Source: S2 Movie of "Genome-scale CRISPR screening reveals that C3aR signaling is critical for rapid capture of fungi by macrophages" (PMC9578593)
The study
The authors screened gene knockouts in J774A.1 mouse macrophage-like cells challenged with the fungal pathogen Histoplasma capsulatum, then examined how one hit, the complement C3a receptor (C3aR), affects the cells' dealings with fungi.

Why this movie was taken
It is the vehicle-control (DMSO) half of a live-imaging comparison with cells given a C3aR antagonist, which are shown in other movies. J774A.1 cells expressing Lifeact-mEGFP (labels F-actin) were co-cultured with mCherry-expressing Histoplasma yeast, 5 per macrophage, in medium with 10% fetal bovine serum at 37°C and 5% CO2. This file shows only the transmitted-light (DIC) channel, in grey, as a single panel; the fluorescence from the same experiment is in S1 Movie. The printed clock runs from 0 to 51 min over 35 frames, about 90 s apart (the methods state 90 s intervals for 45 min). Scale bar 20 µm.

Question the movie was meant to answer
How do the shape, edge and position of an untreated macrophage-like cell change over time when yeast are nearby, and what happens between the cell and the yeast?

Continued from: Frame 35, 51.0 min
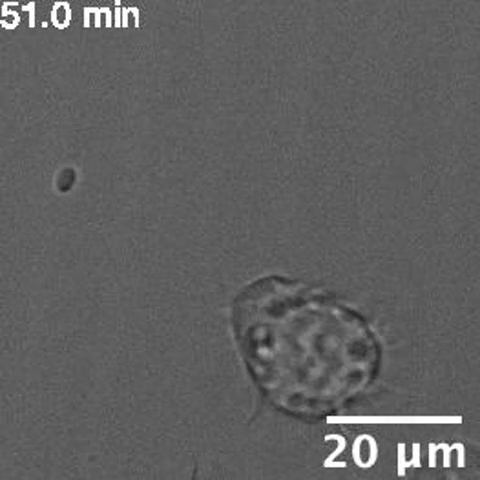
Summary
The macrophage moves by pushing its edge outward through actin polymerisation, then shortening, probably through actomyosin contraction and adhesion release. DIC labels none of these; the companion Lifeact channel (S1 Movie, same field and clock) shows F-actin at the protrusions. The cell began about 23 µm long with protrusions at several sites, 23-26 µm from a cluster of two larger yeast and one small one. By 4.5 min it had one dominant front aimed roughly at the yeast. At 7.5-9 min an actin-capped lobe surged 10-12 µm over the yeast, stretching the cell to about 45 µm. By 12 min the yeast were inside and had been carried about 9 µm back with the withdrawing lobe. The cell shortened to about 32 µm by 15 min, re-extended along the same axis to 44 µm by 19.5 min, then withdrew fully at 22.5-28.5 min. Its anchored tail came in by 33 min, leaving an oval about 22 by 17 µm. From 34.5 to 51 min ruffles, spikes and granule-poor zones appeared at changing sites without a lasting front, although a second yeast drifted about 30 µm away. The body finished roughly 9-10 µm from its start, toward the first yeast's side.

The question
Largely answered with the companion channels. Shape, edge and position are clear: polarised extension (1.5-9 min), withdrawal with capture (10.5-15 min), re-extension (16.5-19.5 min), withdrawal and rounding (22.5-33 min), then unpolarised probing with little net travel. DIC alone leaves the interaction uncertain, but mCherry shows it: weak signal inside the actin cap at 9-10.5 min, three bodies inside the cell at 12 min and again at 18-21 min, loss of signal at 28.5-34.5 min, probably because the yeast left the thin confocal section, and signal inside again from 36 to 51 min. The dark body near the lower margin never carried mCherry. The moment of phagosome closure was not resolved, and the second yeast was never touched. In the antagonist example (S3 and S4 Movies) yeast began only about 6 µm away, yet the cell ruffled without a sustained front and contact came at about 54 min. One cell per condition, with drifting yeast, cannot show attraction or a role for C3aR. The antagonist, SB290157, also has off-target activity at C5aR2 [PMC7859635].

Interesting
1. The cell re-extended along its earlier axis at 16.5-19.5 min, after it had already engulfed the yeast. The anchored tail may store polarity, or a cue may persist. The repeat is clear, the cause uncertain. Test: track Lifeact and a myosin reporter in many cells, with and without yeast, and detach tails by laser.

2. Stable rounding followed loss of the tail at 33 min, and later protrusions never became a front. Adhesion loss may prevent polarity. Engulfed cargo may also matter, but it did not stop the re-extension at 16.5-19.5 min. The sequence is clear from one cell, the link a guess. Test: label paxillin, measure traction, and compare cells with and without mCherry yeast inside.

3. Granule-poor zones formed at opposite ends: one refilled within 90 s (39-40.5 min), with a rim weak in F-actin; the other persisted from 49.5 to 51 min with an F-actin-lined rim but no F-actin filling it. A bleb fits the first, and a bleb that has regained its cortex may fit the second; confidence is low. Test: faster Lifeact imaging with a membrane marker, plus Arp2/3 or myosin inhibition.

